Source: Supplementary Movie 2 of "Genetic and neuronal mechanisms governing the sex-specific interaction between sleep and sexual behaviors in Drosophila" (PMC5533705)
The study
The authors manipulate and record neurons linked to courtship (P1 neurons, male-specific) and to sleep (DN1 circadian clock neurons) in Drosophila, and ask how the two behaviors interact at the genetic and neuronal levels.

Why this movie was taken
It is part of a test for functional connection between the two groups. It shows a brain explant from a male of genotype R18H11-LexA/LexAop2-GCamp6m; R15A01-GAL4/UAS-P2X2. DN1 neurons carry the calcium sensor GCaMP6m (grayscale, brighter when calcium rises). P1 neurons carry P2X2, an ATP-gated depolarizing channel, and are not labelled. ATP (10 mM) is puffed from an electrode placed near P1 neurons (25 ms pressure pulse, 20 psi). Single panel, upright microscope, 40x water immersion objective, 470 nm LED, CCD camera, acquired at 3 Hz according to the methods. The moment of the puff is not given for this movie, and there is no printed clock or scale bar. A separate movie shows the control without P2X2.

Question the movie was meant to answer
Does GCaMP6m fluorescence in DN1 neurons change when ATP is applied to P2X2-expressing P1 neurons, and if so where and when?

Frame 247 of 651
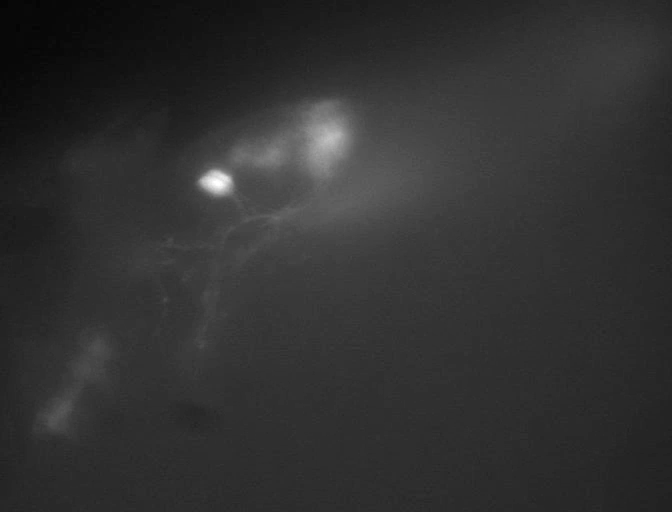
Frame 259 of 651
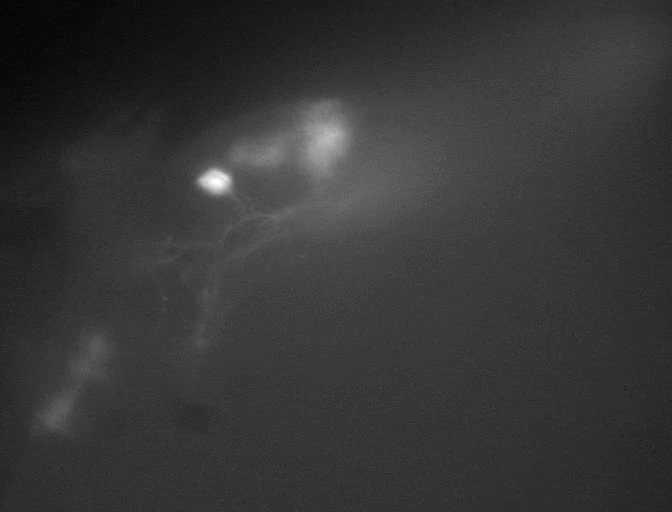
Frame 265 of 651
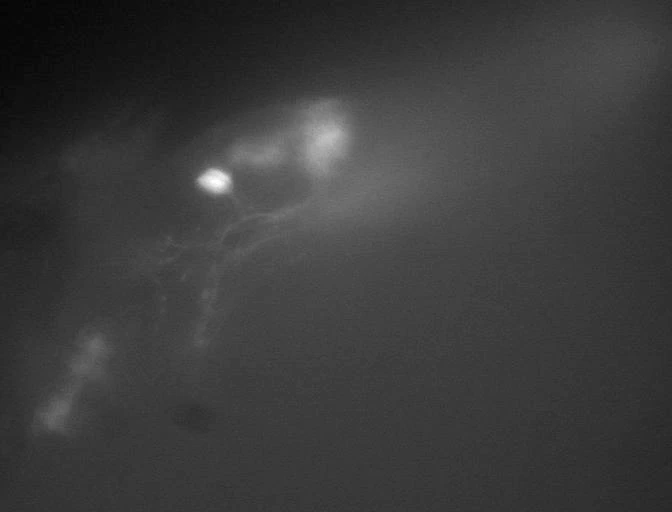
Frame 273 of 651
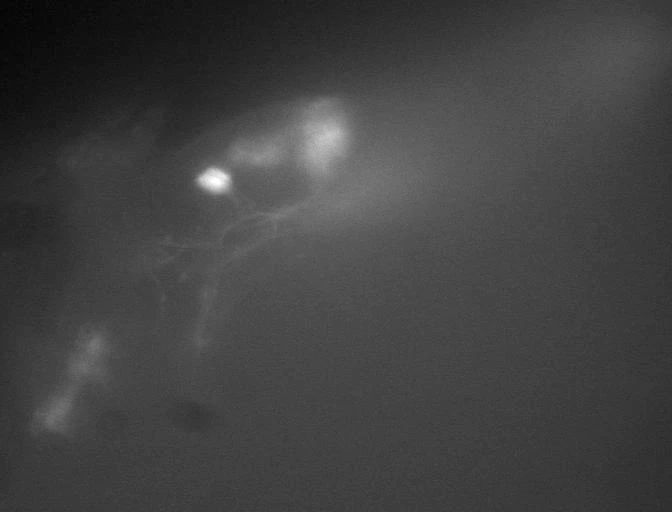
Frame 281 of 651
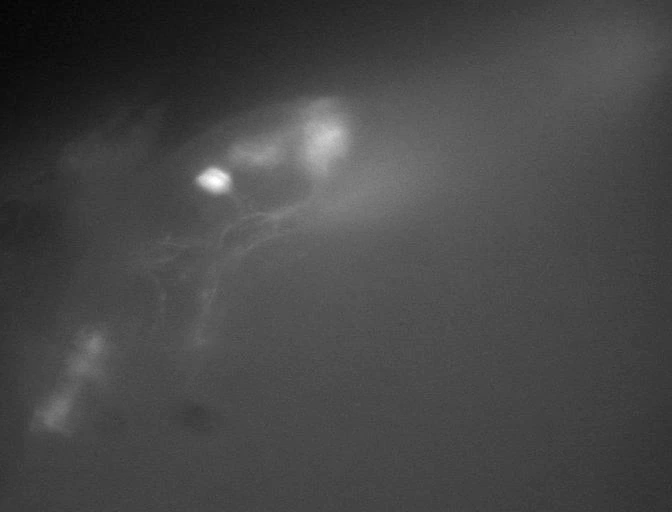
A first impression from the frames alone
Late, shared and deep loss of DN1 calcium signal about a minute after ATP. Frames: after near-stability from the ATP label (about frame 31) to about frame 225, the DN1 cells dim together. The focused soma starts far brighter than the middle patch and ends close to it. That within-frame comparison does not depend on the display rescaling. The soma keeps its outline. Knowledge: P2X2 opens in milliseconds, so a one-minute latency does not fit a direct fast synapse. Inference: slow or relayed inhibition, or withdrawal of tonic drive, in cells with high resting calcium. The background does not predict a fall.

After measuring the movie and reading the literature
Sleep-linked neurons go dark before they brighten
In the one fly brain filmed, about a minute after courtship-linked neurons were stimulated, 11 of 13 measured parts of the sleep-linked clock-cell network lost at least 30% of their calcium-sensor light before brightening, a loss the paper does not mention and whose cause is untested.

No test here can show the cause: there is one P2X2 brain, no calcium-insensitive reference colour, no voltage record, no vehicle puff and no receptor block. What can be tested is whether DN1 clock neurons really lose sensor light about a minute after ATP is puffed onto P2X2-expressing R15A01 (P1) neurons.

They do in this brain. The movie masks it, because each frame is stretched to its own brightest pixel, so fading cells make everything else seem brighter. After correction for background and drift, 11 of 13 regions fall by at least 30% from their pre-fall level (10 of 12 without one unreliable edge region). Two lower-left structures fall by only 23% and 6%, so 'all visible cells' is too wide. The focused left soma goes from 0.87 of its starting contrast to 0.28. Six background references give the same reversible dip of 66-72%. Background noise at matched brightness is two to three times higher in the trough, as expected if display gain rose. The soma keeps its width.

Clear falls begin at frames 219-251, about 65-70 s after the label at 3 Hz. The right soma is half recovered at frame 343, the left only at 437. Neurites then overshoot to 2.4-2.5 times their start. The first reader saw the dip but not its full length, staggered recovery or rebound.

In the one no-P2X2 brain there is slow fading and no reversible dip above 7%. That fits a P2X2-dependent cause, but the evidence is mixed. The tissue slides about 4.7 pixels in step with the fall, with no clear lead of either, and shifts again at recovery; the control moves under one pixel. A bath, osmotic or chemical event could do both. P1 neurons are reported as cholinergic and not in contact with DN1, so inhibition needs a relay.

The paper reports and models excitation only. Its six-brain mean peaks near 1.9 min with no early dip, when the left soma, middle patch and neurites here are below baseline. I found no mention of a decrease in the text passages, supplement or review file.

The nearest known result is a 60% fall in R18H11 DN1 GCaMP after ATP on DTk>P2X2 brains. New here are the R15A01 source, delay and rebound, in one brain. I put relayed inhibition with rebound at about 45%, a bath or chemical event at 35%, and leave the mechanism open. Raw traces from all six brains, with a reference colour, would decide.

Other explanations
1. Bath, osmotic, temperature or ATP-chemistry event. About 35%. For: fall and tissue slide are simultaneous, second slide at recovery; slow; shared by most regions. Against: control brain shows no dip and moves under 1 px, though one brain cannot show that the event was matched; neighbouring cells recover at different times.
2. pH or metabolic/ionic disturbance after strong drive, dimming GCaMP without lower calcium. About 12%. For: slow, seen only in the P2X2 brain. Against: staggered recovery not predicted. Untested.
3. Movement or focus loss as an optical cause. About 4%. For: coincident slide. Against: dip persists after drift correction, width constant, flux down 70%, displacement remains after full recovery.
4. Lamp dimming. About 2%. Against: background division removes it; left and right somata follow different courses.
5. Display rescaling or brighter background. About 2%. Against: six references agree, matched-brightness noise is higher.

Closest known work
Nearest, PMC8184744 (opened): same DN1 driver R18H11, same P2X2/ATP method; DTk activation lowers DN1p GCaMP6 by 60%, no response to ATP without P2X2. Left as new: a dip after ATP on R15A01 (P1) neurons, its one-minute delay, staggered recovery and rebound, in 1 brain.
PMC5533705 (source, opened): same preparation, reports excitation only.
PMC7609064 (opened): P1>P2X2 excites DA-PB neurons; cites the source for DN1; no DN1 recording in the passages found.
PMC6246841 (opened): P1 and sleep; no match for DN1, calcium or P2X2.
PMC6960142 (opened): DN1p review; no P1-induced DN1 inhibition in passages found.
PMC9407311 (opened): dopamine receptors in DN1p and sleep; no P2X2 calcium recording in passages found.

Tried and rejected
Raw display traces: rejected, each frame is rescaled. One background reference: replaced by six, same result. Fixed regions: repeated with drift correction, same result. 'All structures fall': rejected, 2 of 13 do not reach 30%. Top-right edge region: unreliable, negative trough. Bright right soma at 317-440 as activation above baseline: rejected, it only recovers earlier. Defocus: rejected. Noise as an exact gain scale: rejected. Movement starting clearly before or after the fall: not found, they are simultaneous. Movie 4 as a repeat: rejected, different readout and changing visible structures.

